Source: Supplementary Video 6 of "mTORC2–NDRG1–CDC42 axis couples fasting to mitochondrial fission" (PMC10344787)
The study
The authors ask how fasting and lipid supply affect mitochondrial shape and dynamics in mouse liver and cultured cells, and test whether the kinase complex mTORC2 and one of its targets, the protein NDRG1, play a part.

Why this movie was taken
It is the wild-type NDRG1 condition, for comparison with a phosphorylation-deficient NDRG1 mutant and with knockdown cells. NIH3T3 mouse fibroblasts (control siRNA according to the matching figure) express mCherry-tagged wild-type NDRG1 (red); MitoTracker Green labels mitochondria (green). Cells were kept in serum-free medium with the dye for 30 min, washed, then imaged live as single confocal planes with a 63x objective. One merged panel; a thin white box marks a region of interest. The methods give one frame per 27 s for simultaneous two-channel imaging, over 10 min; this file has 16 frames and no printed clock, so its exact timing is unsure. No scale bar is visible in the frames supplied.

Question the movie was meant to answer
How are NDRG1 and mitochondria positioned relative to each other over time, and what, if anything, happens to mitochondria near NDRG1?

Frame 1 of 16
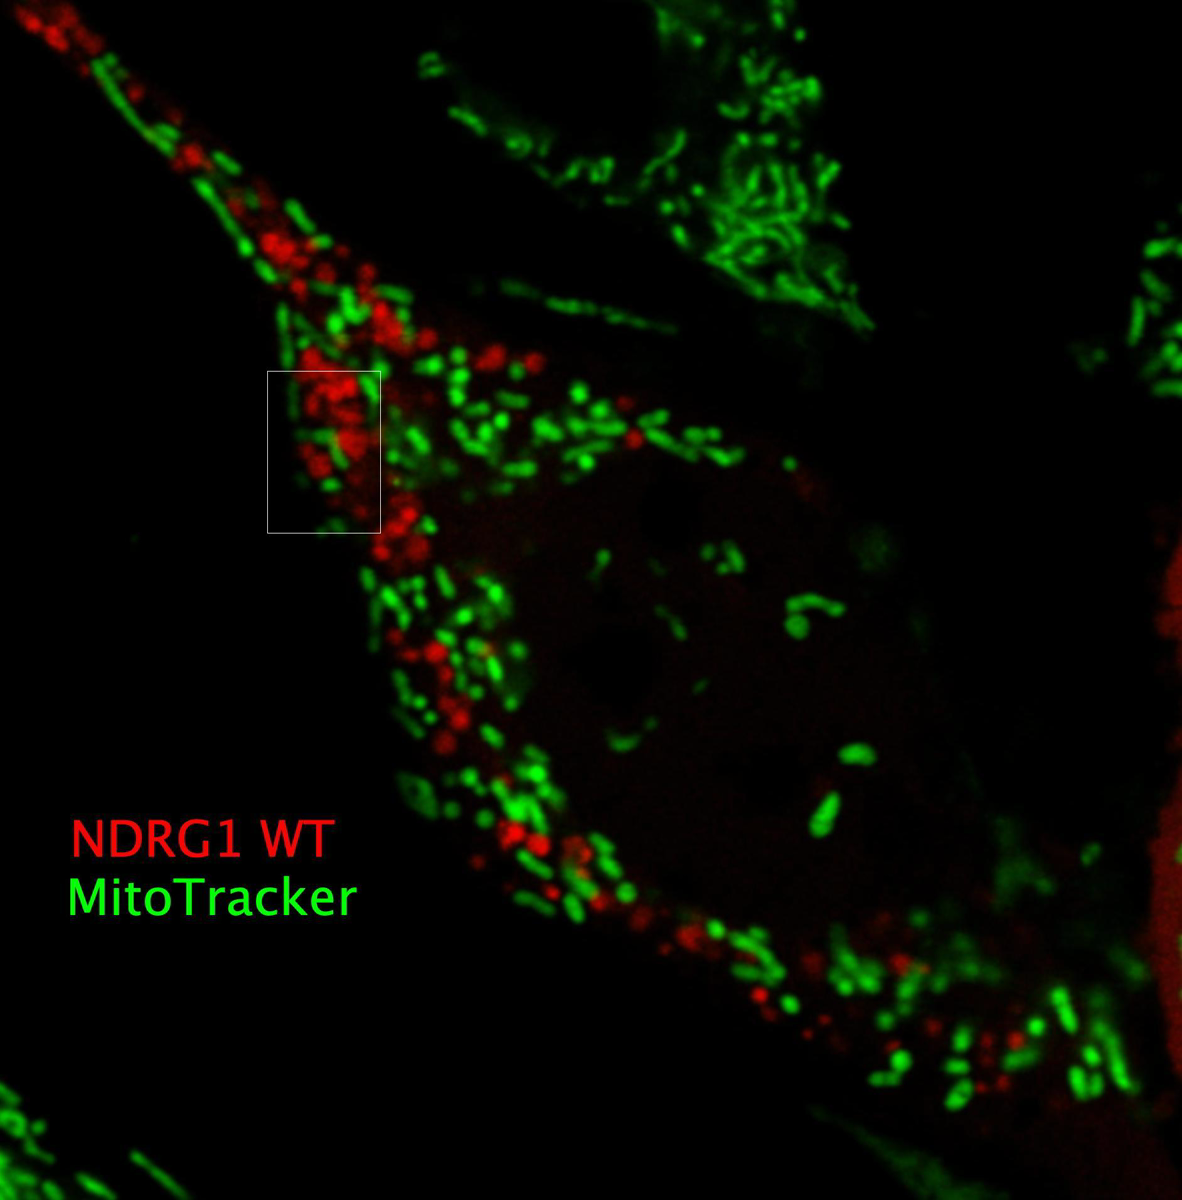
This fibroblast keeps its mitochondria as a changing population: they fuse, divide and travel along microtubules, and division usually involves the GTPase DRP1, often where ER or lysosomes touch them (lysosome contacts: PMC6176412). mTORC2 signals through kinases such as SGK1, which is known to phosphorylate NDRG1, a protein linked elsewhere to endosome recycling and lipid handling. The experiment asks whether wild-type NDRG1 meets mitochondria, and whether they then change shape, divide or move.

At the start, the central cell holds mCherry-NDRG1 mostly in round puncta, clustered at the base and toward the tip of its long process and scattered along one side of the nucleus, with only a faint diffuse pool. They are probably endosomes: in HEK293 cells NDRG1 fractionates with recycling and late endosome markers and not with LAMP1 (PMC1952073). No organelle marker confirms this here, and red tags cleaved from fusion proteins can build up in lysosomes (PMC10085801). Its mitochondria are mainly short rods and spheres, with longer ones aligned in the process, probably along microtubules. A neighbour without visible NDRG1 puncta has a denser, more tubular network, but one such pair cannot show that NDRG1 causes fragmentation.

In the boxed region, NDRG1 puncta pack between and against mitochondria with little overlap, so NDRG1 is beside mitochondria rather than coating them. One mitochondrion there is bent, a crosswise arm running without a break into an oblique rod, and NDRG1 compartments press against it at the bend. A separate small sphere lies below the rod. Whether these are contacts or simple crowding needs time, since one optical plane cannot prove touching.

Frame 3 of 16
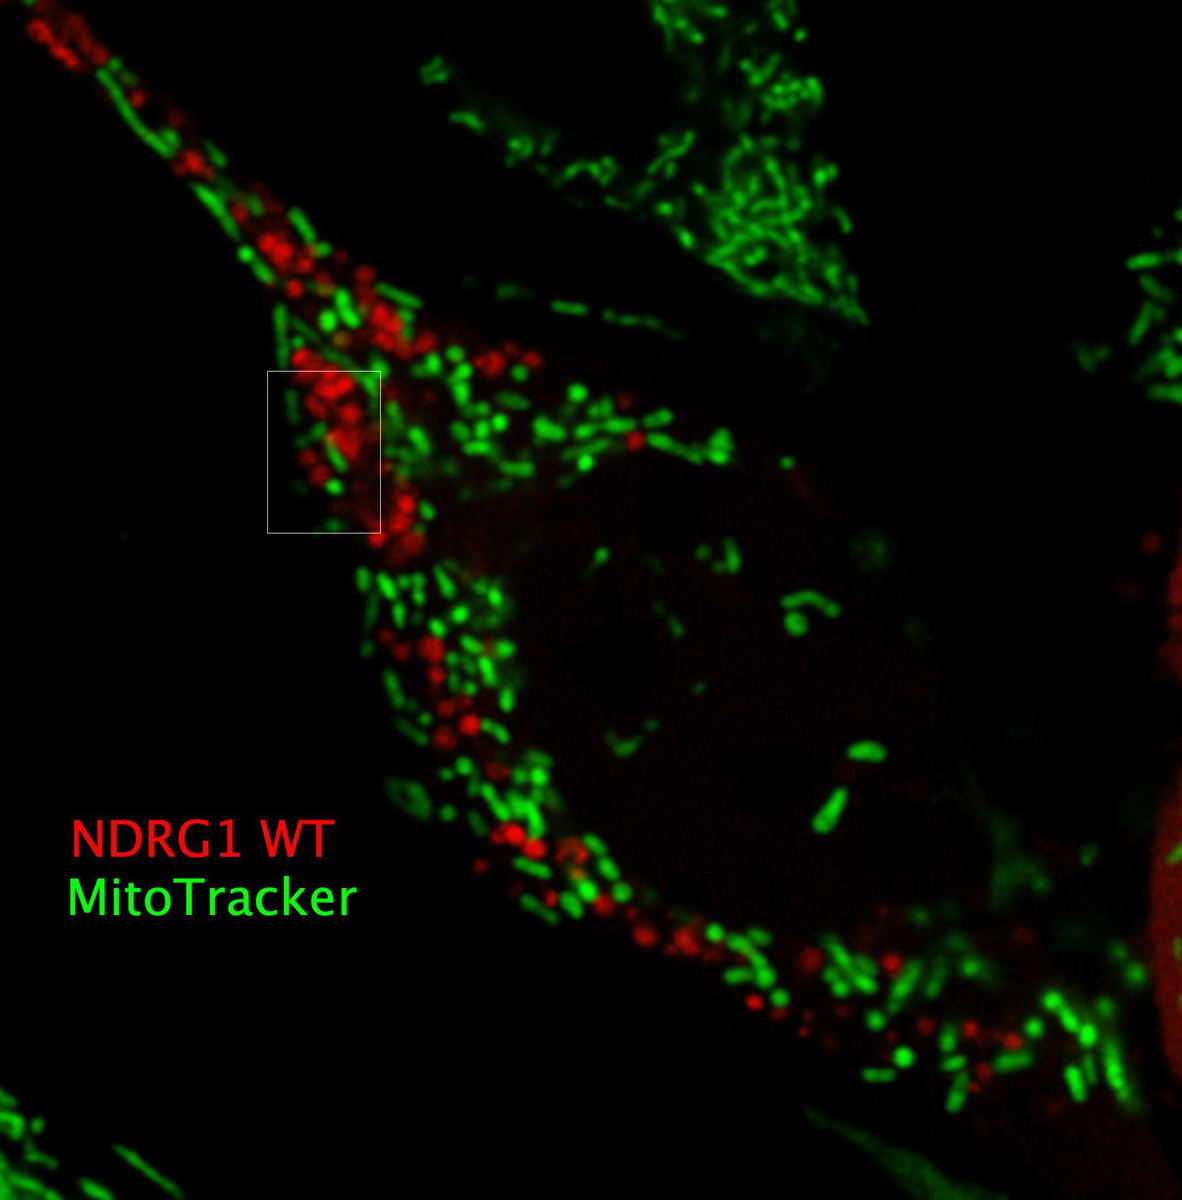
A mitochondrion in the boxed region begins to narrow where NDRG1 sits against it. It was one continuous bent body; by frame 3, about a minute in, signal at the bend has fallen to about 60% of its weaker arm, and the crosswise arm is tilting away from the oblique rod while an NDRG1 compartment stays pressed against the narrowing point. That fits the start of division at a contact site, where DRP1 would be expected to act, though the bend could also be tilting out of the optical plane. The small sphere below the rod is still separate.

Elsewhere the NDRG1 compartments and mitochondria jostle locally more than they travel, so many neighbours stay together. Along the upper side of the nucleus, one NDRG1 punctum stays at the end of a mitochondrial rod in all three frames. Tethering could hold it there, but so could shared attachment to the cytoskeleton or crowding.

Farther along the nuclear edge, two rod ends draw together into one bright spot, which could be fusion or simple overlap. Most rods and spheres keep their shape, so NDRG1 proximity alone does not promptly divide a mitochondrion.

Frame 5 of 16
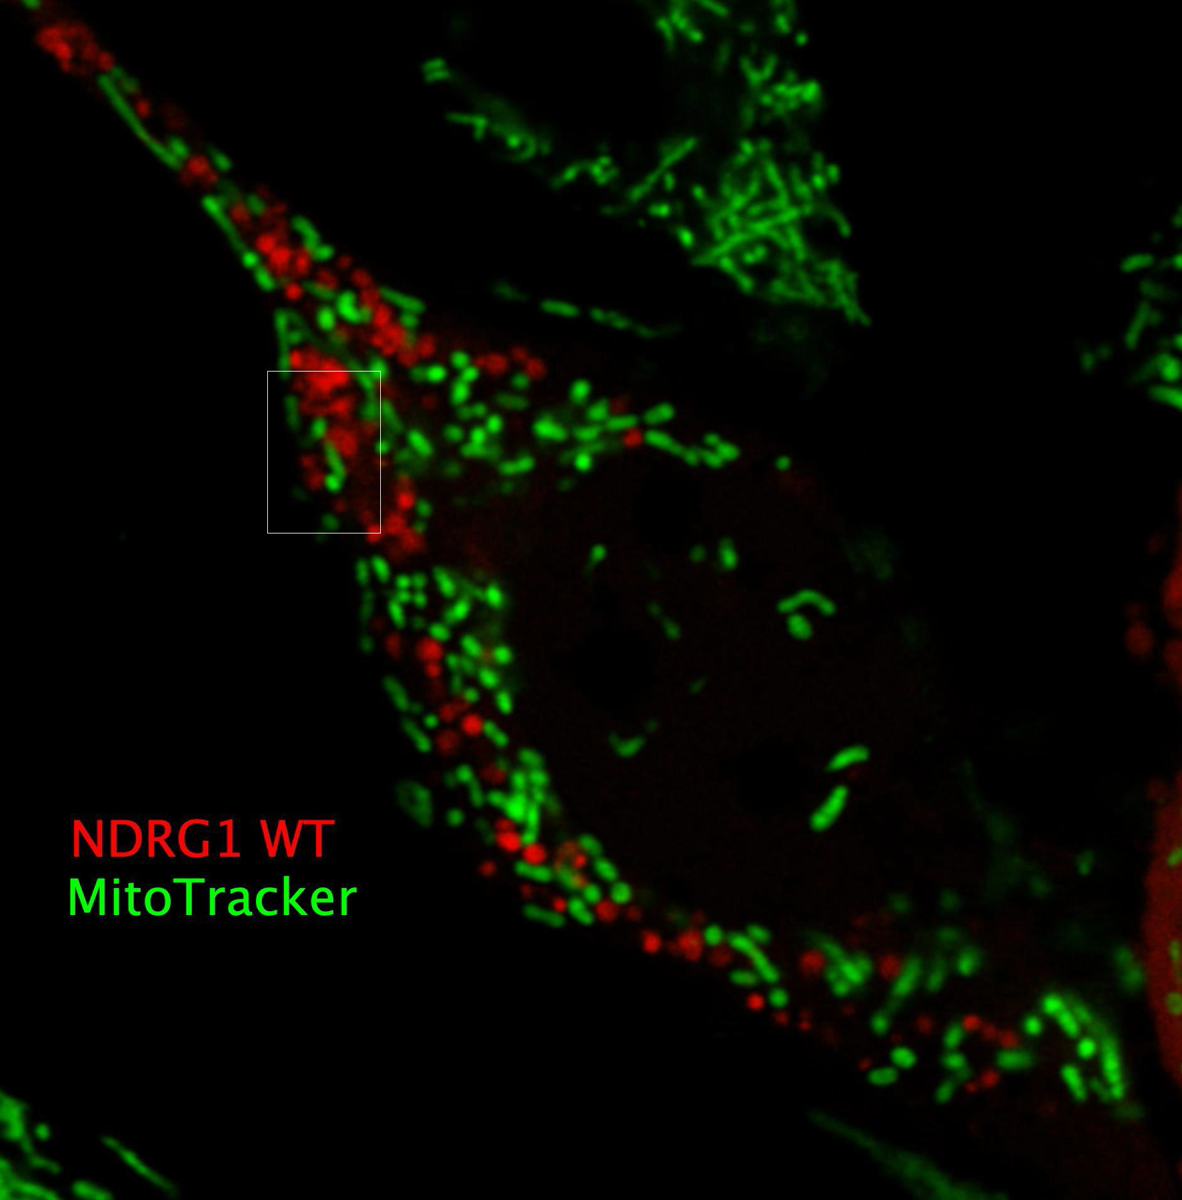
The bent mitochondrion in the boxed region thins further at its bend, with NDRG1 still beside the thin point. The signal joining the crosswise arm to the oblique rod drops from about 60% to about 25% of the weaker arm between frames 3 and 5, and the arm, now a short upright body, draws away. Narrowing followed by separation at an NDRG1 contact is what fission would look like; two abutting mitochondria sliding apart is less likely because the body was continuous at the start. At its other end the oblique rod meets the small sphere below it, and by frame 5 the two read as one longer body, through fusion or close abutment. The same mitochondrion thus parts at one end and joins at the other.

Along the upper nuclear edge, the same NDRG1 punctum is still at the end of its rod, which strengthens the case for a lasting association, though not for a molecular tether. The bright spot beyond it has opened into a V whose limbs remain joined at the outer end, so fusion and overlap are still both possible.

Over the nucleus, two rods keep a faint NDRG1 punctum in the gap between them while one swings toward the other; they were already separate, so this is not a division. Near the lower nuclear edge, a ring-like NDRG1 compartment overlaps mitochondrial signal in all three frames, possibly partial wrapping or stacking in depth.

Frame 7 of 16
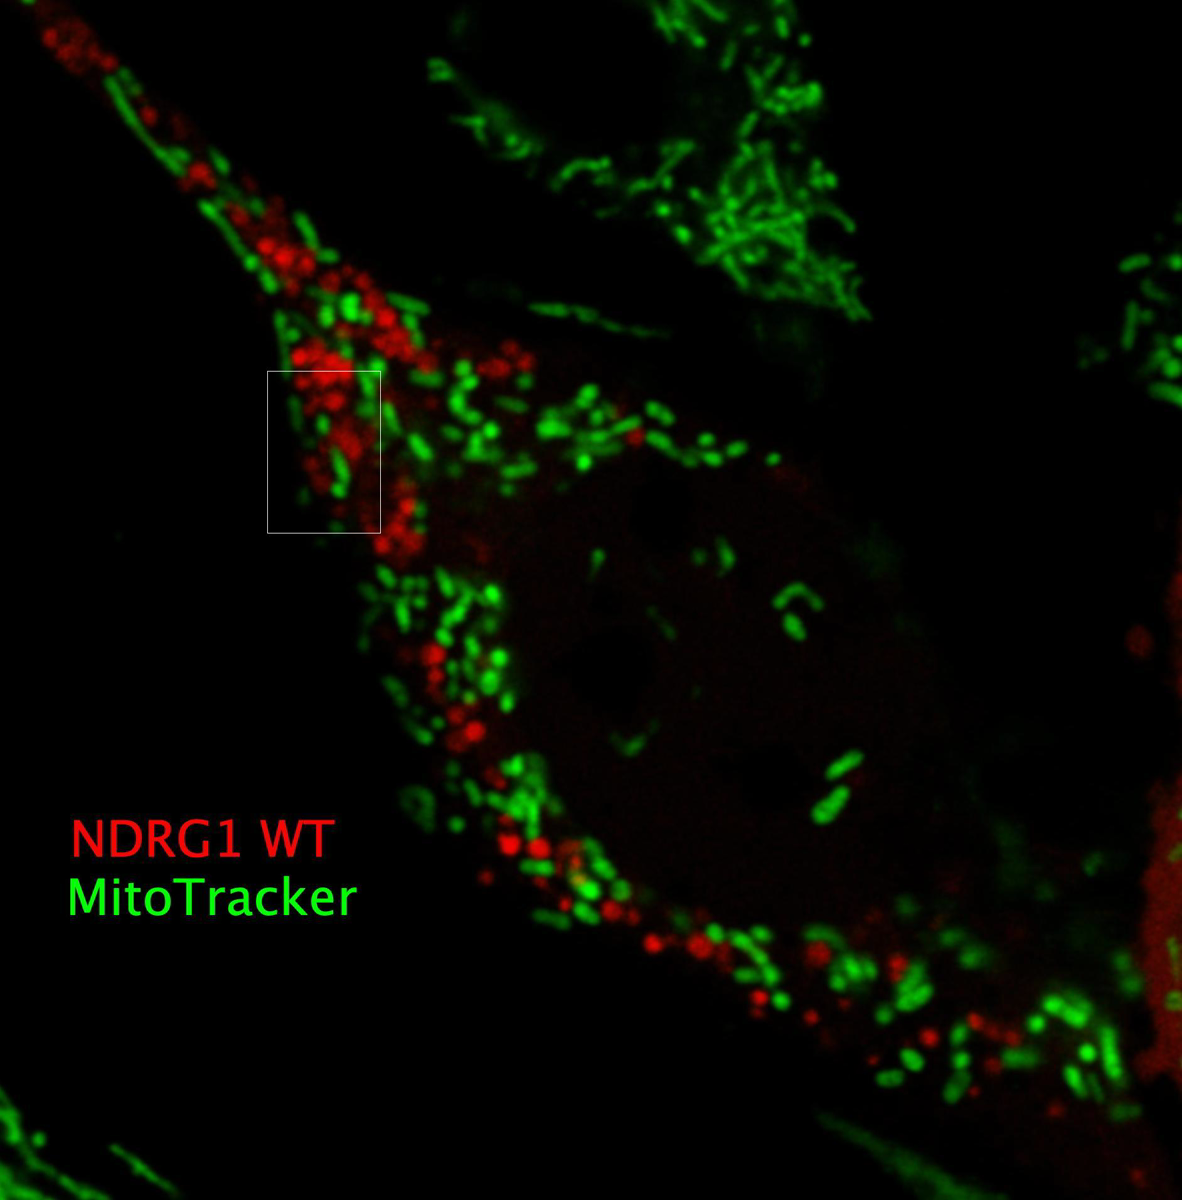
The bent mitochondrion in the boxed region has come apart: from frame 6 its two pieces are divided by a clear dark gap, and they lie farther apart than before. The bend had narrowed steadily for about two minutes with NDRG1 beside it, so this is a strong candidate for fission at an NDRG1 contact, although a single plane without DRP1 labelled cannot prove scission. The oblique piece is hooked and continuous with the former sphere at its lower end in frame 6; by frame 7 a slight neck shows at that junction, with NDRG1 puncta nearby but not on it.

Along the upper nuclear edge, the NDRG1 punctum stays at its rod's end. The outer part of the adjoining mitochondrial chain, away from the punctum, now resolves into separate short bodies, through division or untangling of pieces already apart. Over the nucleus, the two rods line up end to end with a narrow gap and do not fuse, while the faint NDRG1 punctum sits beside the gap rather than filling it.

At the lower nuclear edge, a bright mitochondrion now abuts the ring-like NDRG1 compartment, overlapping at one tip, which favours close apposition over full wrapping.

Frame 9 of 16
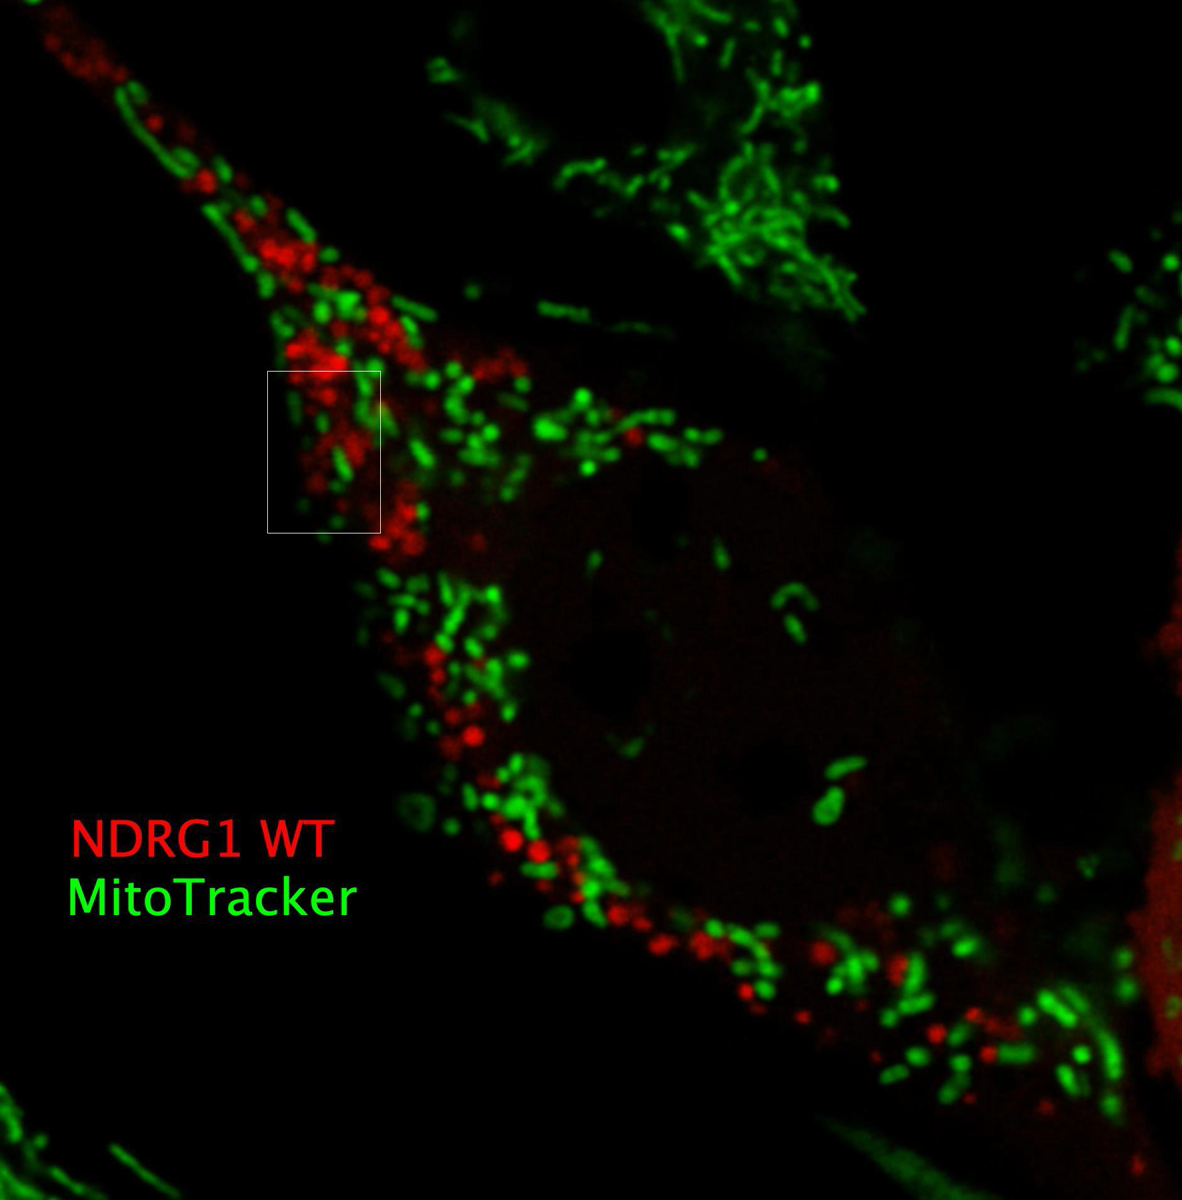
Mitochondria in the boxed region and on the upper nuclear edge both change their connections. In the box, the hooked mitochondrion narrows between its oblique rod and the small lower piece, and the bridge dims from frame 7 to 9 as the lower piece fades. NDRG1 puncta are close by but not at this neck, so it differs from the earlier split at the bend. It may be a second division, or a sphere that had only abutted the rod now leaving the plane.

Along the upper nuclear edge, the NDRG1 punctum holds its place while a two-lobed mitochondrion drops down and meets the rod passing above the punctum. They are separate in frame 7 and read as one long body in frames 8 and 9, which could be fusion or close overlap. The outer bodies draw back toward the punctum, so their spacing is reversible and the earlier separation there is weaker evidence of division.

In the narrow strip between this cell and its neighbour, with no NDRG1 visible, a long, thin, beaded mitochondrion becomes a bright rod and a fainter segment with a gap between them. That fits fission, but a stretch leaving focus could look the same. At the lower edge, the overlap with the ring-like NDRG1 compartment fades, leaving the two side by side, which argues against wrapping.

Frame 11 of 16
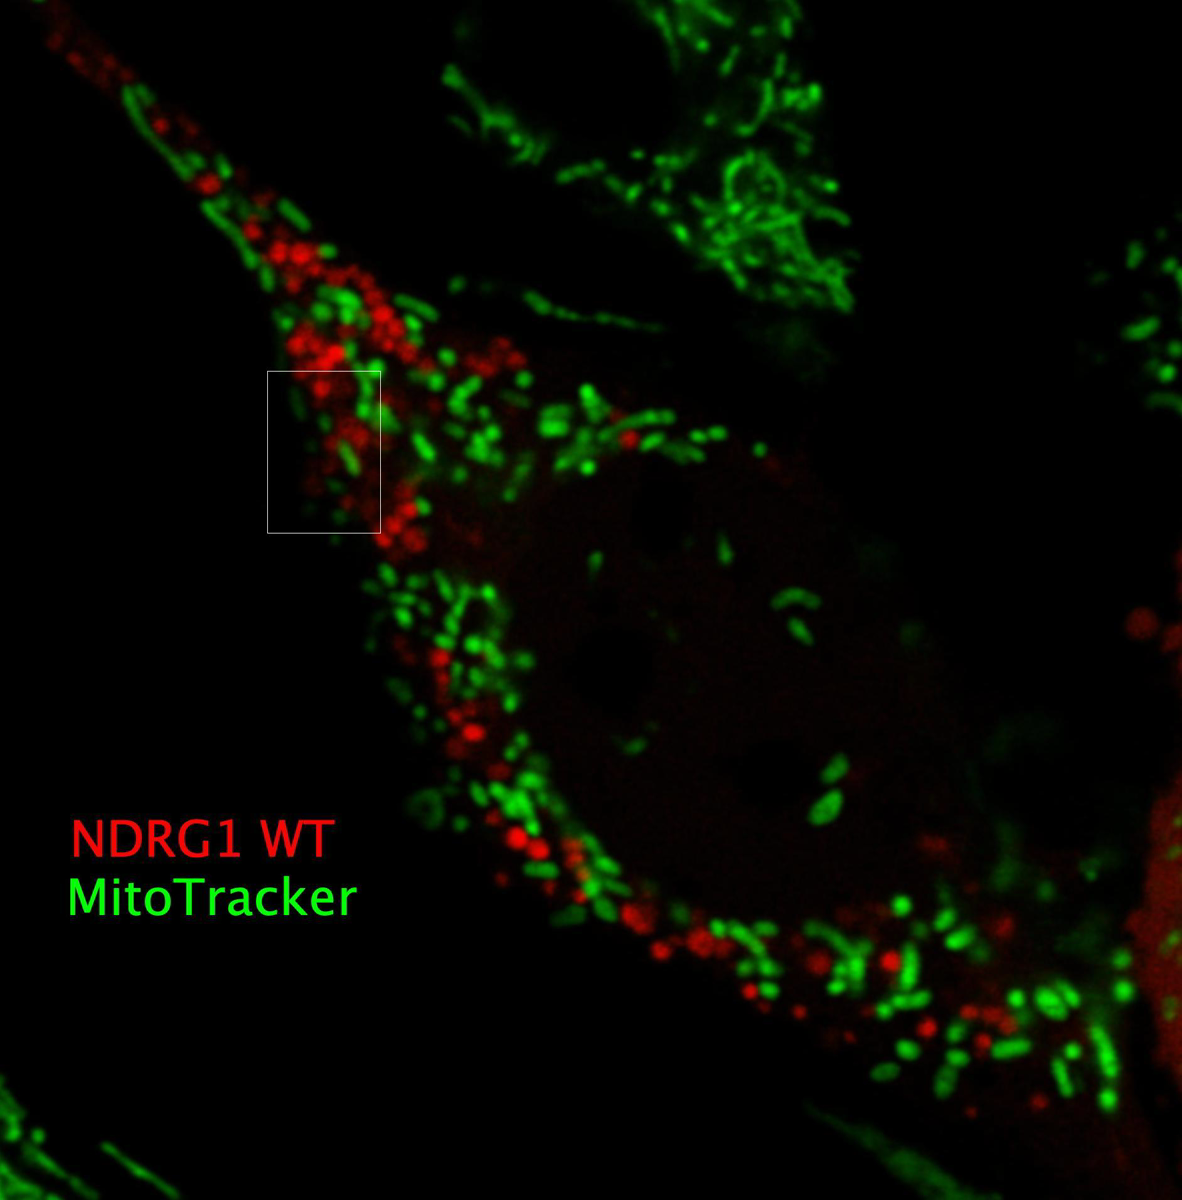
Mitochondrial continuity changes here without a clear NDRG1 trigger. In the boxed region, the small lower piece becomes fully separate from the oblique rod by frame 11, with no NDRG1 at the gap; the piece is dim, so loss of focus may contribute. The oblique rod itself stays intact against NDRG1 puncta.

In the strip between the cells, the rod and faint segment again look like one thin, beaded mitochondrion. Their gap was probably a stretch out of focus, though rapid rejoining is possible.

A new candidate lies toward the far end of the lower nuclear edge. A curved mitochondrial arc, dimly linked through frame 10, becomes a compact upper body and a separate lower rod by frame 11. No NDRG1 punctum is visible at the break, and tilting out of the plane could also open it.

Nearby, a different NDRG1 compartment from the ring-like one, lying against an upright rod, appears as two puncta in frame 10 and one compact punctum in frame 11 while the rod stays whole, so NDRG1 compartments can reorganise during close apposition. At the ring-like compartment, some overlap with mitochondrial signal returns. Along the upper nuclear edge, the long body above the punctum remains joined. Over the nucleus, the upper rod swings into line with its partner, but the two remain separate.

